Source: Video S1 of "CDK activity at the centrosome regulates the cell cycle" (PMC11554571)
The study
The authors work in Schizosaccharomyces pombe and ask what the cyclin "hydrophobic patch", a substrate docking site, does in S-phase and mitotic B-type cyclins, including any role in where they localise. They compare normal cyclins with hydrophobic patch mutants.

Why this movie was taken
It shows the wild-type form of the S-phase cyclin Cig2, the comparison for a patch-mutant movie. Cells carry endogenous Cig2 tagged with mNeonGreen (left panel, "Cig2(WT)") and Sid4-mRFP, a marker of the spindle pole body, the yeast centrosome equivalent (right panel, "Sid4"; its signal is close to background). Both panels are greyscale views of the same field. The cyclin gene cig1 is deleted and cdc13 expression is repressed with thiamine. Cells were arrested in G1 by nitrogen starvation, released, and imaged live on agarose pads at 32°C from about 1.5 h after release for 4.5 h. The printed number runs from 92 to 352, apparently minutes after release, so about 10 min per frame. A scale bar is drawn; its length is not stated.

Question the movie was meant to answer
Where in the cell is wild-type Cig2 over time after release, and how does its signal relate to the Sid4 marker?

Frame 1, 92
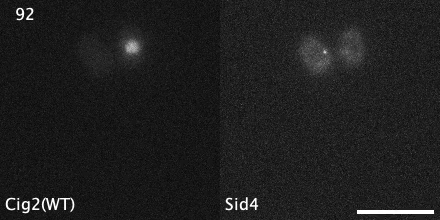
Two small, rounded fission yeast cells are leaving a nitrogen-starvation G1 arrest, and they are already out of step with each other. In *S. pombe*, a single kinase, Cdc2 (CDK1), drives both S phase and mitosis, and its cyclin partners help set when and where it acts. Cig2 is the main S-phase cyclin: from other work, its transcription rises at G1/S through the MBF factor, and ubiquitin-dependent proteolysis later removes it. With *cig1* deleted and *cdc13* repressed, these cells depend largely on Cig2-CDK, so its own behaviour can be followed. The question is where normal Cig2 goes, and whether it visits the spindle pole body, where mitotic cyclin-CDK is known to concentrate, as a baseline for the docking-patch mutant.

At 92 min, one cell has accumulated Cig2 in a single compact, rounded region about half the cell's width, almost certainly the nucleus, with only a weak haze around it. Its neighbour shows barely any signal, so it has probably not yet started making Cig2, or has already degraded it. Sid4 marks one clear spindle pole body in that Cig2-poor cell, but none stands out in the Cig2-rich cell, where the pole may be out of focus. Cig2 therefore shows no resolvable pole focus yet.

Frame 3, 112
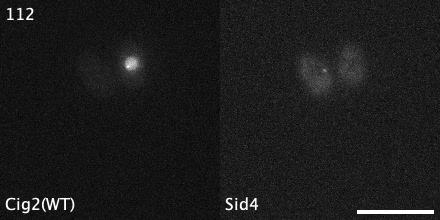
In the Cig2-rich cell, some Cig2 is concentrating at one point on the nuclear edge, most likely the spindle pole body, while the cyclin stays abundant throughout the nucleus. The slight bulge at the nuclear rim at 102 min coincides with a clear Sid4 spot in the same cell. By 112 min a sharper, brighter Cig2 dot sits on that side of the nucleus, and a barely detectable Sid4 signal lies at the same place. The likeliest reading is that some Cig2-CDK docks at the pole, which in fission yeast sits at the nuclear envelope; in other work, too, endogenous Cig2 is nuclear and accumulates at the pole (PMC9457408). Sid4 is so weak in this cell at 112 min that an intranuclear cluster remains possible for that one dot. The pool feeding it is still growing slightly, by roughly a tenth since 92 min, with no sign of net Cig2 destruction.

The neighbour stays Cig2-poor although its Sid4-marked pole remains visible. A pole alone is therefore not enough for a visible focus; Cig2 must presumably accumulate first.

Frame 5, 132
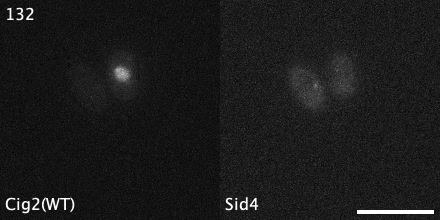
The Cig2-rich cell keeps a small excess of cyclin at its spindle pole body while most of the Cig2 fills the nucleus. The sharp point of 112 min softens, but at both 122 and 132 min the part of the nuclear edge richest in Cig2 is the part beside this cell's Sid4 spot, which is clear at 122 min and fainter at 132 min. Two successive matches with Sid4 favour pole-bound Cig2-CDK over an intranuclear cluster, and they also make the 112 min dot easier to read as the pole. The changing sharpness may reflect how much cyclin is bound, or the pole moving through focus.

Nuclear Cig2 has just passed its peak: since 112 min the nuclear signal has dropped by about a tenth or slightly more, so loss now slightly exceeds synthesis. This is probably around S phase, although DNA replication is not visible here. The neighbour keeps its Sid4-marked pole and remains Cig2-poor.

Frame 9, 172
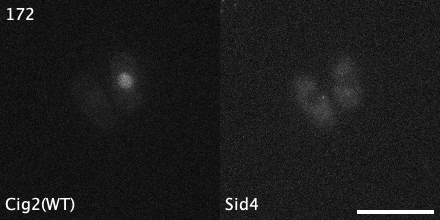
The Cig2-rich cell shows its clearest sign so far of cyclin at the spindle pole body. At 142 min a small Cig2 dot on the nuclear edge coincides with this cell's Sid4 spot. Ten minutes later Sid4 lies on nearly the opposite side of the nucleus, and the Cig2 excess is there too, though weaker. An excess that follows the pole around the nucleus is hard to explain as an unrelated intranuclear cluster. At 162 min Sid4 is too faint to test the match, and by 172 min only a slight unevenness remains, beside a faint Sid4 spot. The excess weakens as the nuclear pool shrinks; pole drift through focus may add to this.

The nuclear Cig2 pool is falling steadily, to roughly 60 to 70% of its 112 min level by 172 min, but stays well above the cytoplasm. Proteolysis outpacing synthesis could explain this, as could growth-related dilution; bleaching is less likely to account for it alone. Both cells are lengthening, consistent with resumed growth after starvation. The neighbour keeps its Sid4-marked pole beside its nucleus, which shows as a dark zone in its background signal. There is at most a trace of extra Cig2 signal over that nucleus by 172 min, perhaps the start of accumulation.

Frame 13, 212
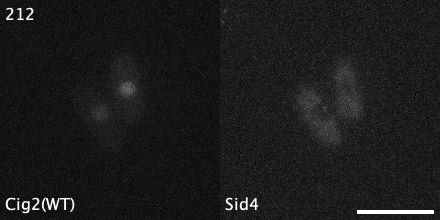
The neighbour has now switched from Cig2-poor to Cig2-accumulating, while the first cell is slowly losing its pool. In the neighbour, a faint nuclear haze can be made out by about 182 min and becomes a distinct nuclear signal by 212 min, matching the dark, nucleus-sized zone in its Sid4-channel background. Of the two options I gave at 92 min, this favours a late start over earlier degradation. It is probably entering its own G1/S wave of *cig2* expression at least an hour and a half after the first cell, which was already full of Cig2 at 92 min. Small size does not obviously explain the delay, because the neighbour looked at least as large as the first cell at 92 min; it may have recovered from starvation more slowly in some other way. Cig2 goes into the nucleus as it builds up, with no visible pole focus, although Sid4 still marks a faint spot at this nucleus.

The first cell's Cig2 remains nuclear but dims gradually, to less than half its 112 min level, and its pole is no longer resolvable. The neighbour's rise argues against a field-wide loss of signal, yet proteolysis, reduced synthesis, dilution and bleaching all remain possible. No abrupt destruction or nuclear division is seen, and both cells continue to lengthen.

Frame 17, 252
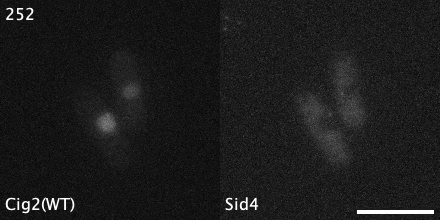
The late-starting cell is now accumulating Cig2 quickly, so the two cells have swapped places. Its nuclear Cig2 rises in every frame, matches the first cell's by about 232 min and is clearly brighter by 242 to 252 min, while its cytoplasm stays dim. Import and nuclear retention therefore keep pace with synthesis, which strengthens the reading of a delayed G1/S wave, probably driven by MBF.

This cell also tests the pole idea. Sid4 marks a faint spot at its nuclear edge throughout. At 222 and 232 min Cig2 shows nothing extra there; by 252 min there is a slight Cig2 excess beside the pole, too weak to call a focus. The pole may gain Cig2 only after the nuclear pool has built up, or a small excess may have been lost in the nuclear glow earlier.

The first cell's Cig2 keeps fading gradually within one intact nucleus. That suggests destruction or dilution modestly exceeding synthesis, with bleaching possibly contributing, rather than abrupt mitotic proteolysis. Both cells lengthen without dividing.

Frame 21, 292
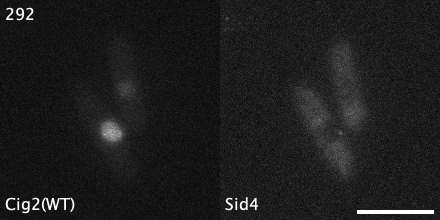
The late-starting cell is still building Cig2 in its nucleus, so its expression wave has not yet given way to net destruction. Its nuclear signal climbs through most of the interval, more slowly by the end, and the nucleus appears somewhat larger, while the cytoplasm stays faint.

Its pole now offers a better test. At 262 min this cell's Cig2-filled nucleus tapers to a point where a Sid4 spot lies, and at 282 and 292 min the spot again sits on a slightly protruding edge. Cig2 is a little stronger beside the pole in most of these frames, but forms no sharp dot. Either a small pole-bound pool is merging with the nuclear glow, or forces acting on the pole, perhaps from microtubules, are deforming the envelope. The shape alone cannot separate these.

The first cell's Cig2 has stopped falling: after a last drop by 262 min its nuclear signal holds at about a quarter of its 112 min brightness, so synthesis and loss are now roughly balanced at a low level. It remains in one undivided nucleus. Both cells are elongating, with no visible mitosis, as might be expected if repressed *cdc13* leaves mitotic CDK too low.

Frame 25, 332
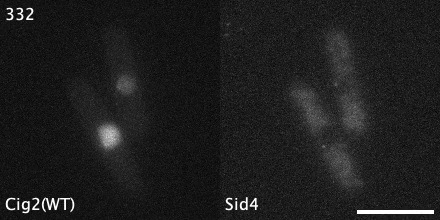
The late-starting cell now puts Cig2 clearly at its spindle pole body. At 302 min a bright Cig2 dot stands out against its full nuclear pool and coincides with the cell's Sid4 spot. At 312 min a weaker Cig2 point on the nuclear edge again lies at the pole; at 322 and 332 min no sharp dot is visible, although Sid4 stays visible. This strengthens the case for Cig2-CDK at the pole. The pole-bound excess is small beside the nuclear pool and is easily masked by the nuclear glow or lost with focus, so its comings and goings need not mean unbinding.

This cell's nuclear pool stays high and is still rising slowly. The first cell's Cig2 has turned upward: from 312 min its nuclear signal climbs in every frame, and by 332 min it is about half as bright again as at its low. Renewed synthesis, perhaps another S-phase-like round, would explain that; repeated S phases driven by periodic S-phase cyclins are known when Cdc13 is lost (PMC2245919). Better focus may contribute a little. Sid4 marks this cell's nuclear edge, with a faint Cig2 point beside it at 322 min, and neither nucleus divides.

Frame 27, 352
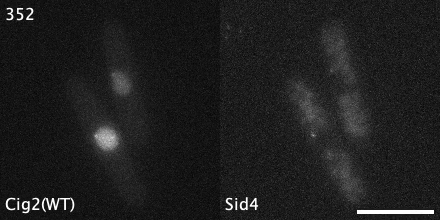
Both cells now show small amounts of Cig2 at the spindle pole body on top of a dominant nuclear pool. In the late-starting cell, a distinct Cig2 dot at 352 min sits on the nuclear edge, beside this cell's bright Sid4 spot. In the first cell, a weak Cig2 point lies at the Sid4-marked pole at 342 min. By 352 min its nucleus is drawn out toward the pole, with a faint Cig2 tip there. Forces on the pole, perhaps from microtubules, may stretch the envelope; one visible Sid4 spot and one nucleus give no sign of mitosis.

The first cell's Cig2 recovery is substantial: its nucleus is now about 75% brighter than at its low around 300 min, and holds this level at 352 min. The late cell stays flat over the same frames, so a field-wide brightening is not the cause, and renewed synthesis becomes more plausible than focus alone. The late cell's pool has levelled off, so synthesis and loss may be nearing balance.

Overall, wild-type Cig2 is mainly nuclear, with a small excess at the pole in most frames where the first cell's pole can be resolved, and in the late cell once its nuclear pool has built up. Whether the hydrophobic patch is required needs the mutant movie.

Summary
In fission yeast, Cdc2 (CDK1) depends on cyclins for its activity and, in part, its location. With *cig1* deleted and *cdc13* repressed, these cells rely largely on Cig2. In both cells Cig2 is imported into the nucleus and kept there, leaving the cytoplasm dim. The first cell is already Cig2-rich at 92 min. Its pool peaks near 112 min, declines steadily to about a quarter of that brightness by 262 to 302 min, then recovers by about 75% from that low by 342 to 352 min. Its neighbour starts late: nuclear Cig2 appears around 182 to 212 min, overtakes the first cell by about 242 min and levels off from about 322 min. The cells probably entered their G1/S expression waves at different times, although DNA replication is not visible. A small Cig2 excess, sometimes a sharp dot, lies at the nuclear edge beside the Sid4-marked spindle pole body. Both cells elongate to roughly three times their starting length without visible nuclear division, as expected if repressing *cdc13* prevents mitosis.

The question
Wild-type Cig2 is mainly nuclear whenever it is abundant, and a small part is enriched at the spindle pole body, as reported for endogenous Cig2 in other work (PMC9457408). The movie answers the nuclear part clearly: 92 and 132 min show it in the first cell, and 212 to 352 min in the second. It supports the pole part well in these two cells. In the first cell a Cig2 excess matches Sid4 in most frames where the pole can be resolved, from 102 to 152 min and again from 312 to 352 min, and follows the pole to the opposite side of the nucleus between 142 and 152 min. In the late cell the pole shows nothing extra at 212 to 232 min, a slight excess from about 252 min, and distinct dots at 302, 312 and 352 min. Weak Sid4 signal, focus drift, nuclear glow and a sample of two cells prevent judging whether binding is continuous or transient. The patch's role needs comparison with the mutant movie.

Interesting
1. The late cell lags far behind its neighbour in the same field: it starts at least an hour and a half later and reaches its plateau more than three hours after the first cell's peak. It was not smaller at the start, so size alone is a poor explanation; slower recovery from starvation may gate *cig2* expression. The delay is clear; its cause is a guess. Tracking many cells with size measurements and an MBF reporter would test it.

2. The first cell's Cig2 fades gradually, then rises again without division. This could be renewed synthesis and perhaps another S-phase-like round, since periodic S-phase cyclins drive repeated S phases after Cdc13 loss (PMC2245919). I am confident of the rise, because the neighbour stays level at the end while it continues, and unsure of its meaning. Z-stacks, longer imaging, a PCNA reporter and DNA-content measurements would test it; proteasome or SCF mutants would show whether destruction drives the fade.

3. The nucleus sometimes tapers toward Sid4, as in the late cell at 262 min and the first at 352 min. Microtubules may be pulling or pushing on the pole. I have low to moderate confidence, because pole-bound Cig2 could mimic a tip. An independent envelope marker, labelled tubulin and microtubule depolymerisation would separate these.

